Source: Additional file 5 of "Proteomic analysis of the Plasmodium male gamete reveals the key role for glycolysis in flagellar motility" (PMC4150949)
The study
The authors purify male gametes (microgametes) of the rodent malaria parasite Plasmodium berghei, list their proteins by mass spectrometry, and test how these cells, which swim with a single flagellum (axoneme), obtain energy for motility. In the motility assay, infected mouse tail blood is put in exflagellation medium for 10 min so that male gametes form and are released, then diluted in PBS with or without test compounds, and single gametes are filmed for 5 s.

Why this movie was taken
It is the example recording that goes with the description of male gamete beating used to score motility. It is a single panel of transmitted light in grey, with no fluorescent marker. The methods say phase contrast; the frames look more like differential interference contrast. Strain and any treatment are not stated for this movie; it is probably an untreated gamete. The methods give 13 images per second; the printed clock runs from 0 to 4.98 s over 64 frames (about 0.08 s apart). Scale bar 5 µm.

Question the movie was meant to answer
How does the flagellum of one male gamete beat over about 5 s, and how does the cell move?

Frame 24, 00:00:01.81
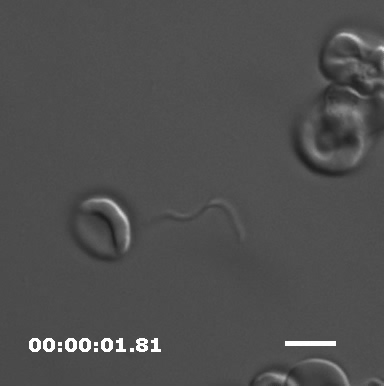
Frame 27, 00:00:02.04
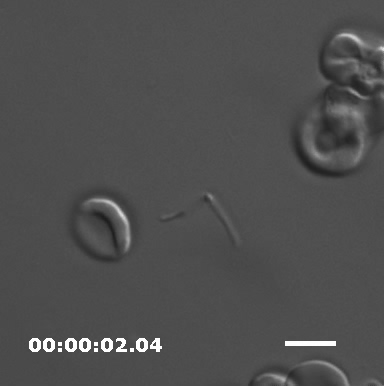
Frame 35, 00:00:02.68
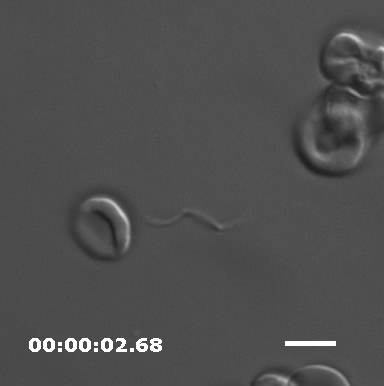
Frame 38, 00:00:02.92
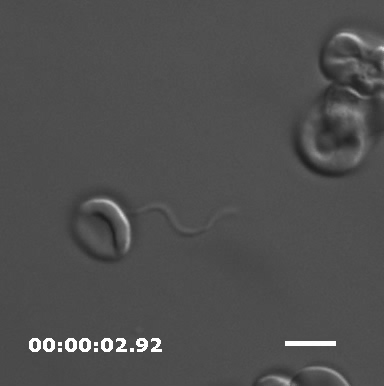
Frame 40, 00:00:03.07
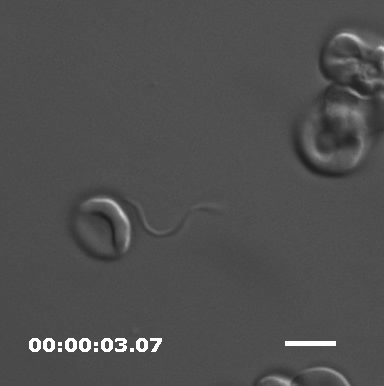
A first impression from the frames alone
The axoneme switches abruptly from a beat near 1 Hz to one several times faster, with no visible trigger. In frames 1-33 bends can be followed in small steps through about two cycles of roughly 0.9 s. From frame 34 (2.60 s) the shape changes by a large part of a beat in each 0.08 s frame, and this lasts to the end. At the switch the near end is at its farthest from the red cell, about 4 µm, so contact with that cell is an unlikely trigger. A one- or two-frame change is hard to explain by gradual ATP recovery and looks more like a regulatory or mechanical threshold. This also matters for the assay: a 5 s recording could score the same gamete as slow or fast. Slow and fast beating in Plasmodium gametes may already be described in older literature, so novelty is uncertain.

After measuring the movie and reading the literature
Malaria male gamete shifts from slow to fast
One malaria male gamete beats slowly for about 2.5 seconds and then, within one or two video frames, changes shape several times faster and swims off; this is exactly what the authors published the movie to show.

What cannot be tested comes first: the movie holds one switch in one gamete, there is no second movie, and the camera (12.65 images per second) is too slow to fix the fast beat rate or the direction of its waves.

A Plasmodium male gamete is little more than a swimming axoneme. For 33 frames this one bends slowly enough to be followed from image to image. From frame 34 its shape differs markedly in every image and it swims away past the red cell.

The change is real and abrupt. With the red cell masked, similarity of successive images is at least 0.85 in all 32 pairs before the change and at most 0.83 in all 31 after; the first changed pair drops to 0.61. The margin is thin, and with a looser mask the ranges just touch, but the step stands in both. The clock runs normally through it. A fit to frames 3-9 gives about 1 Hz; shape recurrence suggests 1.0-1.2 s per cycle; a second fit failed. The later rate is compatible with about 5 Hz. Movement changes too: 1.5 µm/s rightward before, 3.7-5 µm/s left and upward after. That slow rightward drift speaks against the slow beat being an aliased fast beat, without formally excluding it.

The finding is what the movie was published to show. Its title says that a male gamete displays both beats, and the text gives slow at 0-2.5 s and fast at 2.5-5 s. Fig. 2 plots two separate frequency clusters and counts the classes under glycolytic inhibitors. Frequency within a state does not follow energy supply; only the share of time does. So the argument against a graded ATP response is already made there with better data. The worry about misclassification is partly met, since frequency was taken only from gametes beating uniformly. A regulatory or mechanical threshold is plausible but untested here; attachment to the glass cannot be seen.

One residue remains. Slow bends run mostly leftward (17 of 29 usable frame pairs, 8 rightward, 4 still), with stalls, while the fast cell swims left. By ordinary flagellar hydrodynamics (established knowledge) that suggests wave reversal at the switch, but the fast direction is inferred, not seen. PMC4835847 already calls microgamete motion runs and reversals, citing holographic work I could not open.

Verdict: observation confirmed, already in the source paper, low interest.

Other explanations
Aliased ~12-13 Hz beat in the 'slow' phase (wagon-wheel), about 0.03. For: images are sharp in both phases, so blur cannot exclude it; a fast rightward wave could appear as the slow leftward one. Against: it must stay within ~1 Hz of the frame rate for 2.5 s; the cell drifts right at 1.5 µm/s instead of swimming left; ~1 Hz matches the paper's slow class. Formally needs high-speed film.
Dropped frames, splice or focus shift, <0.02. For: near end goes out of plane in frames 26-32. Against: steady clock and neighbours, displacement changes too.
Release from red cell or coverslip as trigger, about 0.1. For: near end touches the red cell in frames 5-9. Against: it is clear of that cell well before frame 33 and already drifting. Coverslip contact cannot be seen.
Gradual ATP recovery raising frequency in proportion, <0.05. Against: step width; the paper finds frequency independent of inhibitor or glucose. A metabolic threshold for state occupancy remains possible and is close to the authors' own speculation.

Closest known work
Nearest, opened: PMC4150949 (source). Same movie, same states, same times. Left as new: only the measured step width of one or two frames, and an unproven hint about wave direction.
PMC4835847 (Carter 2016, opened): swimming speed 5 µm/s, motion 'plausibly constitutes a random walk of runs and reversals', citing Wilson 2013; no beat-state switch found.
PMC2944832 (PF16, opened): beat frequency from 5 s films at 16 images/s; no switching found.
PMC12223287 (LDH2, opened): mentions fast beating; no switch.
PMC4441282 (SAS-6, opened) and PMC13288012 (3D tracking, opened): nothing on states of the beat in passages returned.
Not opened: Sinden & Croll 1975 (the original fast and slow states, cited in the source); Wilson 2013 (not in the open collection at PMC3839686), which may hold direction data; PMC5110981 (Leishmania wave reversal, abstract only).

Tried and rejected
Whole-field frame difference: noise-dominated, no step. First similarity measure saturated at ~0.99 because red-cell edges were included; repeated with masks. End tracking by mask extremes unusable because rim and specks remained, which also biased the first speeds (3.1, 4.5 µm/s); redone in clear regions. Sinusoid fit failed for frames 18-25 and was sign-ambiguous in the fast phase. Fast-phase profile matching gave shifts at the search limit or poor correlation, so no fast wave direction. Seven literature searches found no open report of wave reversal at the slow-fast switch; Wilson 2013 unread.

